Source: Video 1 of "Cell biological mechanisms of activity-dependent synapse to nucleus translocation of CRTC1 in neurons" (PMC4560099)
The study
The authors use cultured hippocampal neurons from newborn rats (mature cultures, 21-28 days in vitro) to study how CRTC1, a coactivator of the transcription factor CREB, is controlled by synaptic activity. In some experiments a UV laser releases glutamate from a caged form (MNI-glutamate) on a small stretch of dendrite.

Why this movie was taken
It checks the calcium signal that goes with local uncaging. The neuron is loaded with the calcium dye Fluo4AM (green, brighter when calcium rises). The region of activation hit by UV is about 100 µm from the cell body; the red box in the frames is presumably this region. Three stacked panels show the same field: green fluorescence (top), transmitted light (middle), overlay (bottom). Scale bar 10 µm. 80 frames; no clock is printed and the frame interval is not stated. In the related uncaging experiments UV was given every 10th frame, in low-magnesium Tyrode's solution with TTX; it is not certain that the same settings apply here.

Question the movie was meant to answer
Does local glutamate uncaging change calcium in the dendrite, and if so where and for how long?

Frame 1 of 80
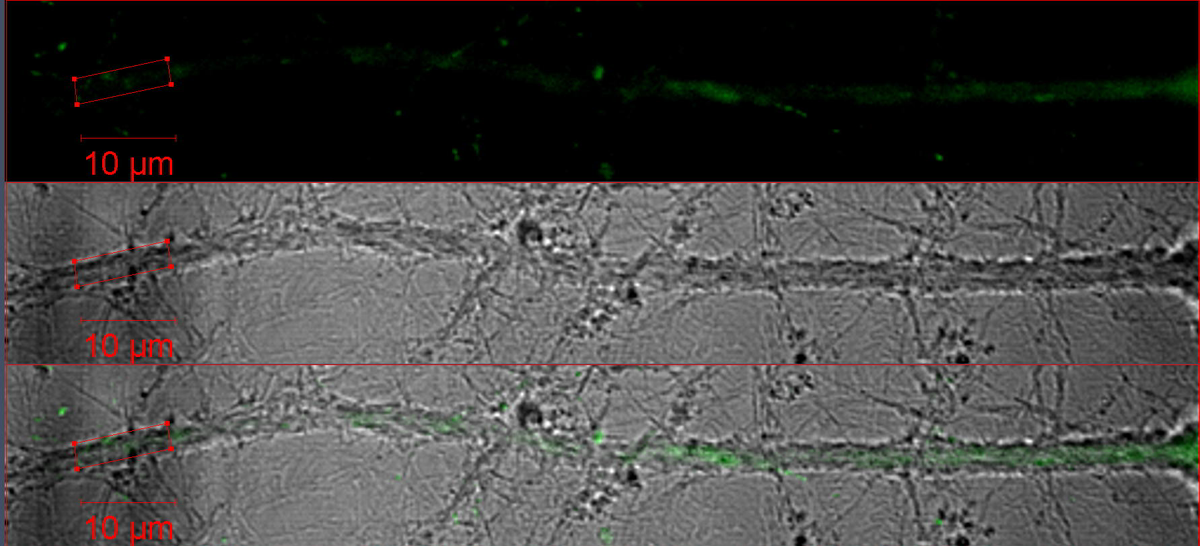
This mature hippocampal neuron holds one long dendrite across the field, crossed by thin neurites that probably include axons of other cells. The dendrite brightens and thickens away from the boxed distal stretch, so the cell body probably lies just beyond that bright end, which fits the stated distance of about 100 µm.

In such dendrites, pumps, exchangers and buffers hold resting calcium near 100 nM. Glutamate opens AMPA receptors, which depolarize the membrane, and NMDA receptors, which admit calcium; voltage-gated channels can add more. If the related settings apply, low magnesium relieves NMDA receptor block and TTX stops sodium spikes, so any spread would depend on passive depolarization, calcium channels, diffusion or internal stores. In other work, calcium activates calcineurin, which dephosphorylates CRTC1 and frees it to travel to the nucleus. Uncaging therefore asks whether a distal synaptic signal stays local or reaches the soma as calcium.

For now the dendrite appears to be at rest: Fluo4 is dim and patchy, faintest in and beside the box. Because Fluo4 brightness also follows dye load, dendrite thickness and focus, the somatic-side gradient need not mean higher calcium there. The small bright specks off the shaft may be other processes or compartmentalized dye. This frame is the provisional baseline.

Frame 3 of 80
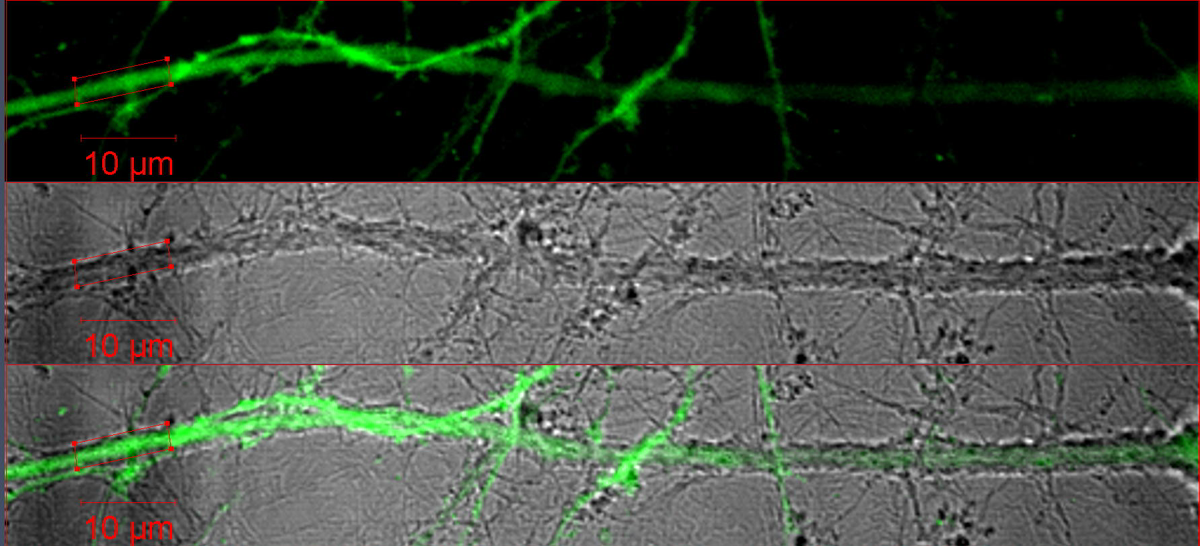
The distal dendrite has taken on a large calcium load. Fluo4 was still at baseline at frame 2, where a small corner mark appeared that may be the UV cue. It then jumped within one frame interval in the boxed stretch, beyond it distally, and strongly for about 40-50 µm toward the soma. The rise fades along the shaft without stopping: 70-90 µm from the box the shaft is about half as bright again as at rest, and near the soma it gained roughly 10%. The shaft's outline in transmitted light is unchanged, which argues against swelling or a focus shift.

The timing and place fit uncaged glutamate opening NMDA receptors and probably voltage-gated channels. Several thin neurites also light up from near darkness: one runs along the distal shaft and is now the brightest structure, and others cross as far as about 65 µm from the box. Some carry spine-like protrusions, so they are probably dendrites, of this cell or others, and glutamate spread, stray UV or synaptic relay probably contributes. They may outshine the shaft because a high surface-to-volume ratio favours larger calcium rises in thin dendrites (PMC4107854).

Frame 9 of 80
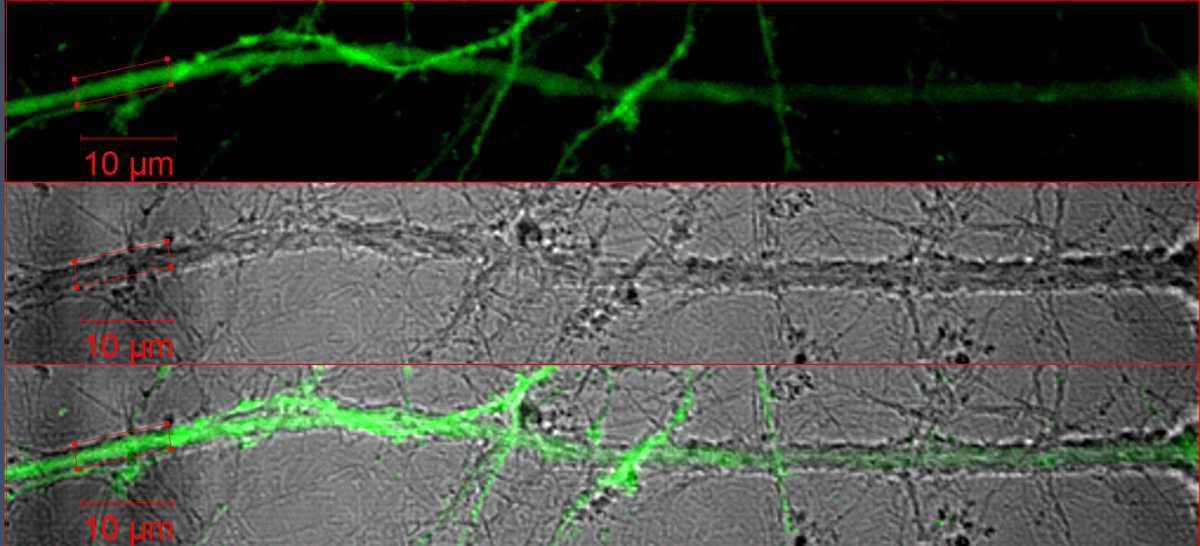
The dendrite cleared only about half of its first calcium load, then took on a second one, so the similar brightness at frames 3 and 9 is not a plateau. Fluo4 in the boxed stretch fell at every frame from 4 to 8, fastest at first, and was still far above the frame 1 level at frame 8. Glutamate was probably dispersing, channels closing, and pumps, exchangers and buffers removing calcium, although slow dye unbinding could contribute.

At frame 9, calcium jumped within one frame interval in the same distal shaft and neurites, to a similar level. The corner mark returned at frame 8, again one frame earlier, so this fits a repeated, timed UV pulse better than recurrent network activity. The spacing is six frames, not the ten of the related experiments. The first pulse did not exhaust or visibly damage the response. The somatic-side shaft rose only by about a fifth, so the second response also weakens steeply toward the soma, perhaps limited by buffering and fading depolarization.

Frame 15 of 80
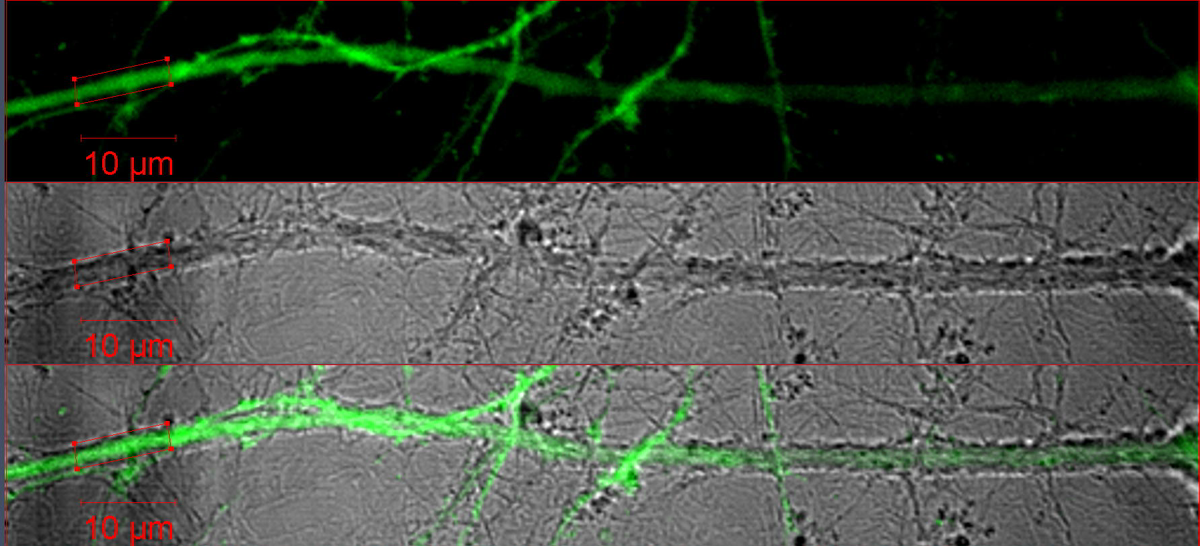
The dendrite repeated the same cycle, clearing about half of its second calcium load and taking on a third. Fluo4 declined steadily from frame 10 to 14, then jumped within one frame interval at frame 15 in the boxed stretch, the adjoining distal shaft and the crossing neurites. The rises now fall at frames 3, 9 and 15, each one frame after a corner mark, which makes a timed UV pulse much more likely than spontaneous network bursts.

Fast entry and slow clearance fit brief channel opening followed by pumping and exchange, with dye buffering probably prolonging the decay. The third peak matches the second, so receptor desensitization or loss of caged glutamate is not yet limiting in the shaft.

The spiny neurite along the distal shaft behaves differently. Close to the box it stayed bright through frame 14 and did not rise at frame 15, although it filled from darkness at frame 3; farther from the box it still rose. It probably holds calcium after one large entry, although altered dye is possible. The somatic-side shaft again rose slightly, by about 15%, and the signal weakens steeply before the soma.

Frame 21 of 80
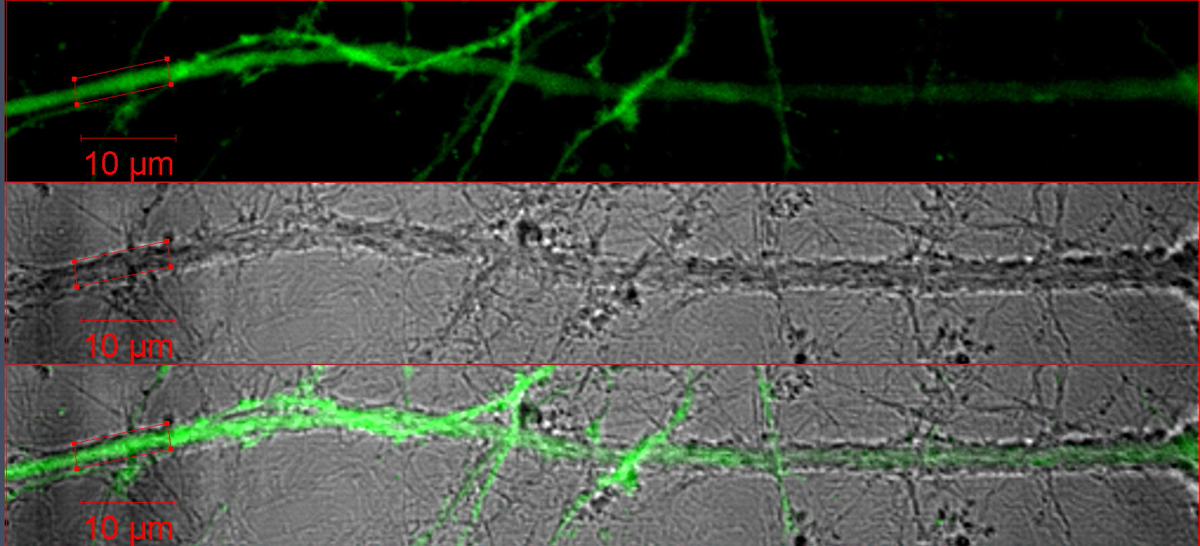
The dendrite completed a third clearance and took on a fourth calcium load, so this looks like a stable driven rhythm. Fluo4 in the boxed stretch faded evenly from frame 16 to 20, losing almost half, and jumped again within one frame interval at frame 21. Rises at frames 3, 9, 15 and 21, each preceded by the corner mark, further favour a timed UV pulse over network bursts.

The shaft's peak is close to the previous one, so incoming calcium and removal are roughly balanced from cycle to cycle. Two thin neurites crossing the shaft about 35 µm from the box brightened in step with it, and the dimmer of the pair peaked about a quarter higher than at frame 15. Perhaps more glutamate reached it, or depolarization recruited more of its calcium channels. A neurite crossing farther toward the soma has instead been peaking lower with each pulse.

The somatic-side shaft rose by only about a tenth. If this dendrite signals to CRTC1, calcineurin would probably be activated repeatedly and mainly in the distal stretch.

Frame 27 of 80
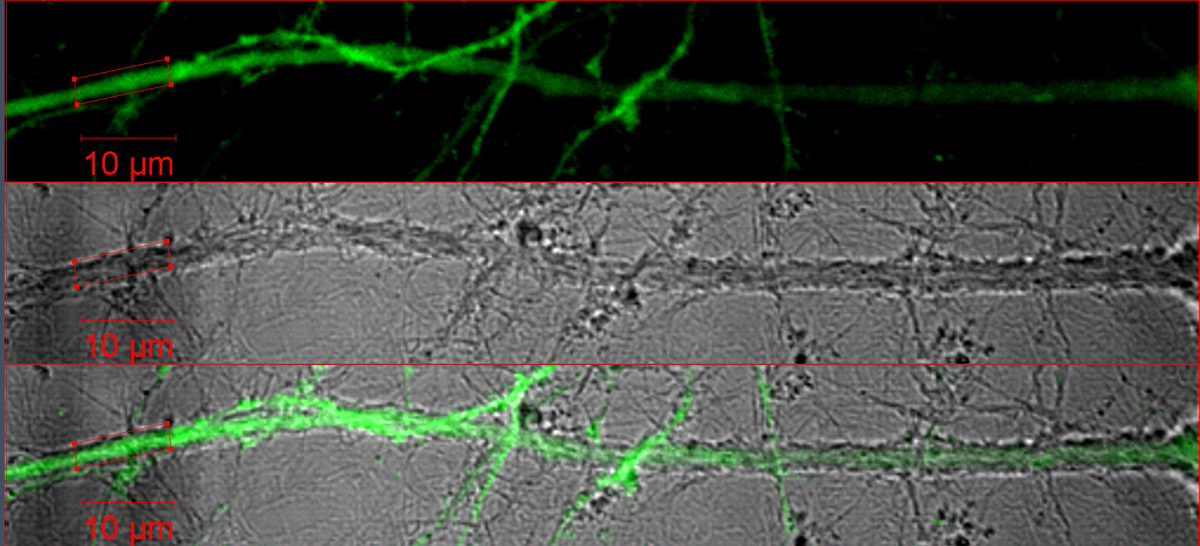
The dendrite cleared part of its fourth calcium load and took on a fifth, keeping the six-frame rhythm and again following the corner mark by one frame. Fluo4 fell at a fairly even pace from frame 22 to 26, which fits removal working against slowly unbinding buffers and dye. At frame 27, the distal shaft regained about its previous peak within one frame interval, so receptor desensitization is not evident there. The boxed stretch, however, lost only about 44% of its peak this time against 50% in the second cycle, an early hint that calcium is leaving it more slowly.

The dimmer of the paired neurites crossing about 35 µm from the box nearly vanished by frame 26 and then returned almost to its frame 21 peak, so its stronger response has lasted. The neurite crossing about 65 µm away peaked about a quarter lower than at frame 3, a gradual loss of response or dye rather than recruitment. The somatic-side shaft rose only slightly, so each load still weakens steeply toward the soma.

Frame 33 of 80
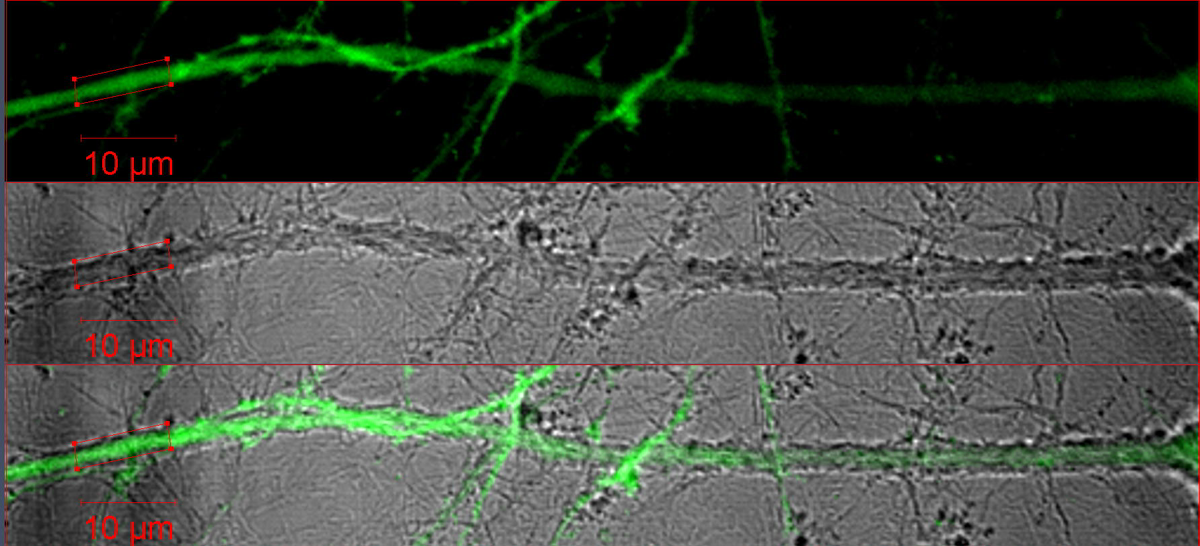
The dendrite cleared part of its fifth calcium load and took on a sixth at frame 33, still on the six-frame rhythm and one frame after the corner mark. Fluo4 in the distal shaft declined through every frame to frame 32 without levelling off. The boxed stretch, the shaft up to about 40 µm toward the soma and the crossing neurites then all brightened in the same frame, with no front moving along the dendrite. Buffered calcium diffuses slowly in other dendrites, so unless the frame interval is tens of seconds, passive depolarization opening local calcium channels, or glutamate reaching several sites, is more likely than diffusion from the box.

Of the paired neurites, one again almost disappeared before refilling while its neighbour stayed visible, so they probably differ in dye load or calcium removal. The shaft shows no beading or swelling in transmitted light, so six loads have caused no obvious excitotoxic damage. The somatic-side shaft rose in the same frame too, but only by about 15%, as expected if depolarization fades with distance.

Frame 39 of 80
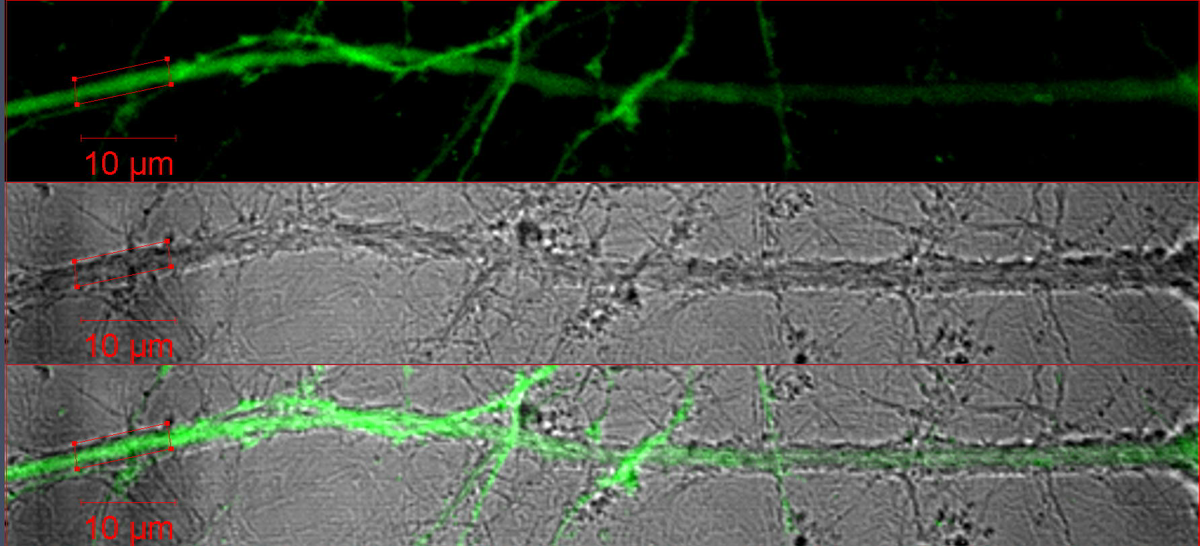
The dendrite cleared part of its sixth calcium load and took on a seventh at frame 39, still one frame after the corner mark. Fluo4 in the distal shaft fell gradually from its frame 33 peak, with no hold at the top, so calcium removal seems to outpace entry from the first frame after each rise. Dye near saturation could still make large loads of different size look alike.

The dimmer of the paired neurites nearly vanished by frame 37 and refilled with its neighbour at frame 39, so its calcium is still driven and cleared each cycle. The boxed shaft lost only about 39% of its peak before the new pulse, against 50% in the second cycle, and at frame 38 was many times brighter than at frame 1. Some calcium therefore probably persists between pulses and is building up near the uncaging site. In other cells, sustained or repeated calcium elevations prolong calcineurin activity (PMC13638984), so this residue could help keep it active. The somatic-side shaft again rose only slightly.

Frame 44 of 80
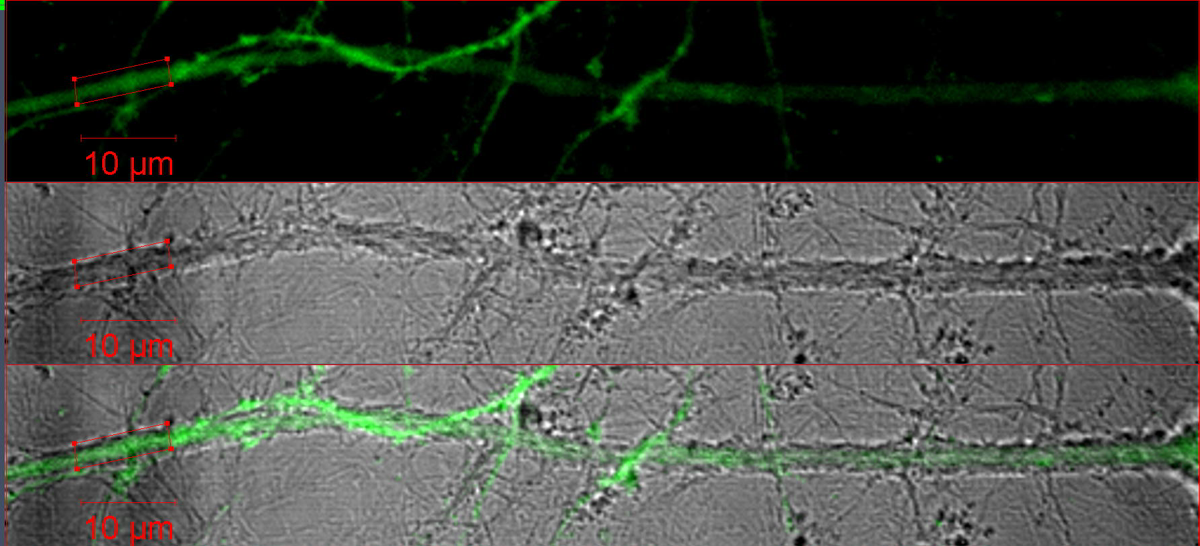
The dendrite is now at the low point after its seventh calcium load, with removal outpacing entry and no new rise yet. Fluo4 in the boxed stretch fell smoothly from frame 40 to 44, but by only about a third of its peak, where the second cycle lost half. About 40 µm closer to the soma, the shaft still loses some 40%, as it did in the third cycle. Clearance is therefore slowing near the uncaging site and not farther away, perhaps because extrusion and mitochondria are loaded there, glutamate lingers, or UV alters the dye.

The dimmer of the paired neurites faded almost completely by frames 42 to 43, while its neighbour dimmed but stayed visible. The spiny neurite along the distal shaft remained bright as the shaft beneath it darkened, so it is still not clearing. The somatic-side shaft also declined from its small peak, with no delayed rise, which argues against a slow calcium wave. The corner mark is back at frame 44, as before every earlier rise, so another should follow at frame 45.

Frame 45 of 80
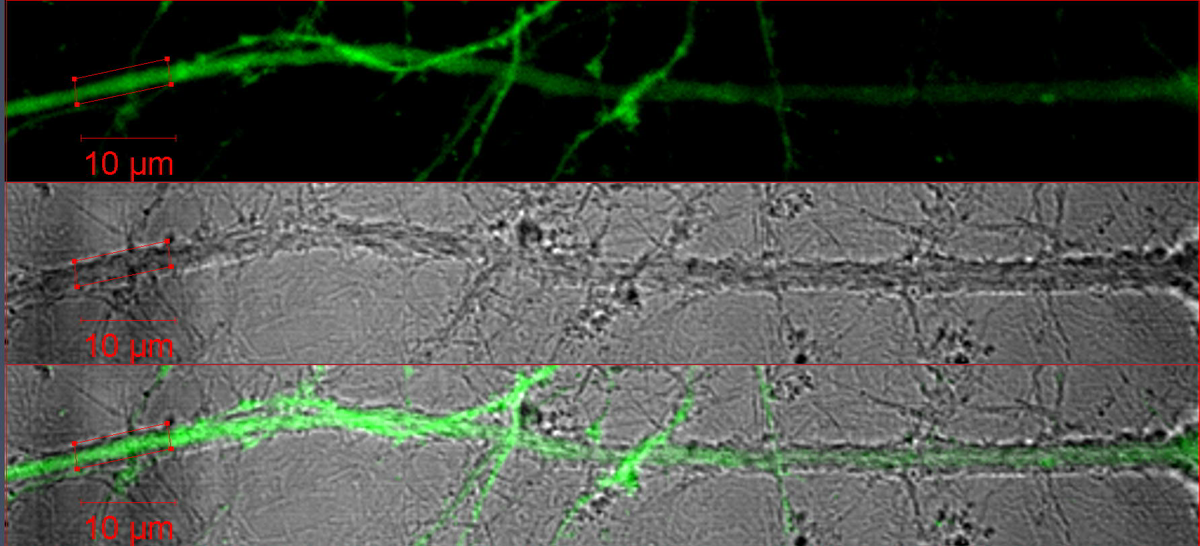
The dendrite took on an eighth calcium load at frame 45, directly after the corner mark, ending the low phase within one frame interval. Fluo4 rose together in the boxed stretch, the adjoining shaft and the crossing neurites. All eight rises have now followed the mark by one frame, so the mark is very probably the UV cue.

In the boxed stretch the step up is only a little over half as large as at frame 15, because it starts from a higher level and peaks slightly lower. About 40 µm toward the soma the step has not shrunk. The box may therefore be losing receptor response, caged glutamate or dye, or its dye may be nearer saturation.

The dimmer of the paired neurites went from nearly invisible to clearly filled, while transmitted light shows its outline unchanged in both frames. Its disappearance therefore reflects low calcium rather than loss of focus. The shaft's rise again fades beyond the paired neurites and is only about 15% on the somatic side, so excitation probably decays along the shaft.

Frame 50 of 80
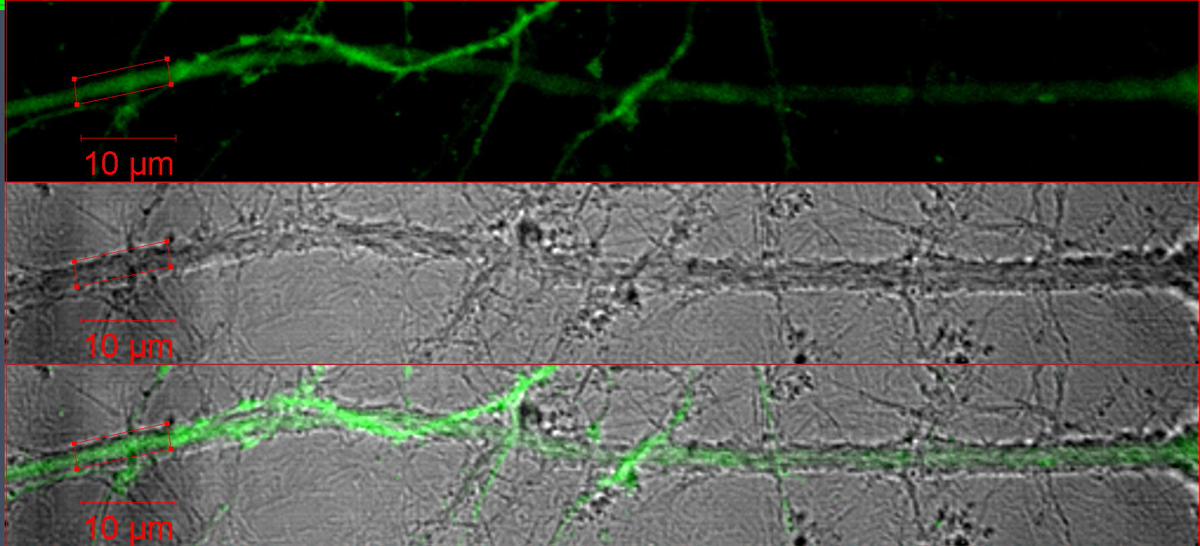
The dendrite partly cleared its eighth calcium load and is back at its low point, with no ninth rise yet. Fluo4 in the boxed stretch and distal shaft fell by a similar amount at each frame from 46 to 50, with no sudden drop. The box lost only about a third of its peak, so calcium, or dye that still reports it, lingers near the uncaging site.

The dimmer of the paired neurites began to fade at frame 46, in the same frame as the shaft, but lost a larger fraction at every step and had almost gone by frame 49. Its neighbour faded at about the shaft's own pace. The dimmer process probably clears calcium faster or has a lower resting signal, and because it sinks toward the black level of the image, its fractional fall is somewhat overstated.

The corner mark is back at frame 50 while calcium is still low, so a rise should follow at frame 51. The somatic-side shaft drifted down from its small peak, with no delayed calcium arriving from the distal load.

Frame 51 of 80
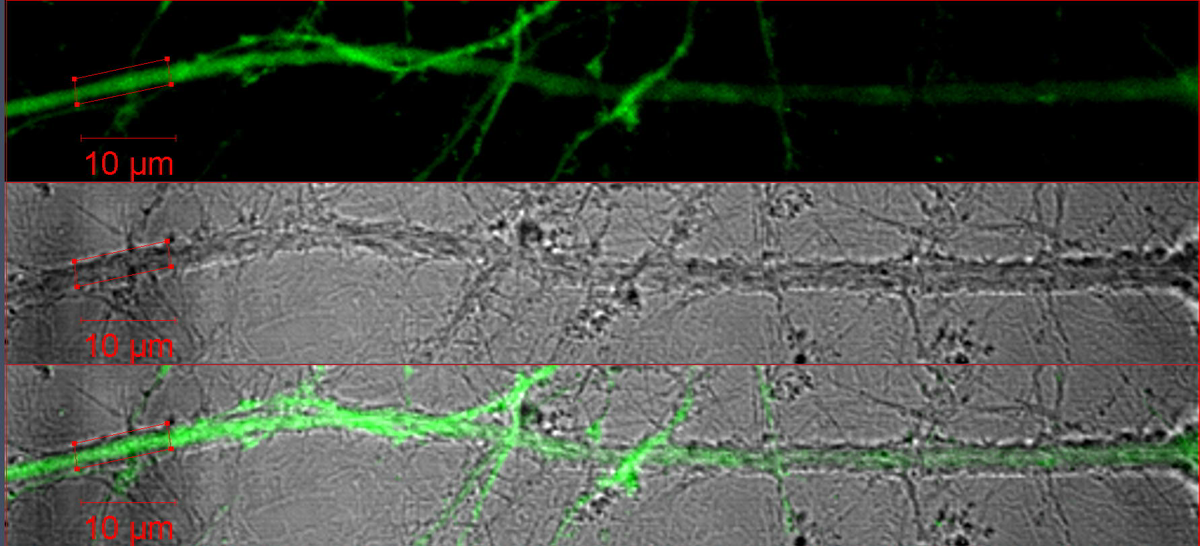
The dendrite took on its ninth calcium load at frame 51, directly after the corner mark, as predicted. Every rise so far has followed the mark, so locked, externally timed stimulation is much more likely than network bursts. It still does not show which channels carry the calcium.

Fluo4 rose within one frame interval in the boxed stretch and along the shaft past the paired neurites, fading near the next crossing neurite. The somatic-side shaft gained only about a fifth, so the response keeps its steep spatial decline.

The dimmer paired neurite went from almost invisible to evenly filled. It does not end at the shaft: a faint continuation on the far side fills in the same frame, so it is more likely a separate process crossing over or under the dendrite than a branch of it. Its neighbour also crosses, meets the bright spiny neurite beyond the shaft, and rose by about 70%, much as the shaft did nearby. Calcium entry near the box is therefore probably shared by several cells' processes, each reached by glutamate or driven through synapses.

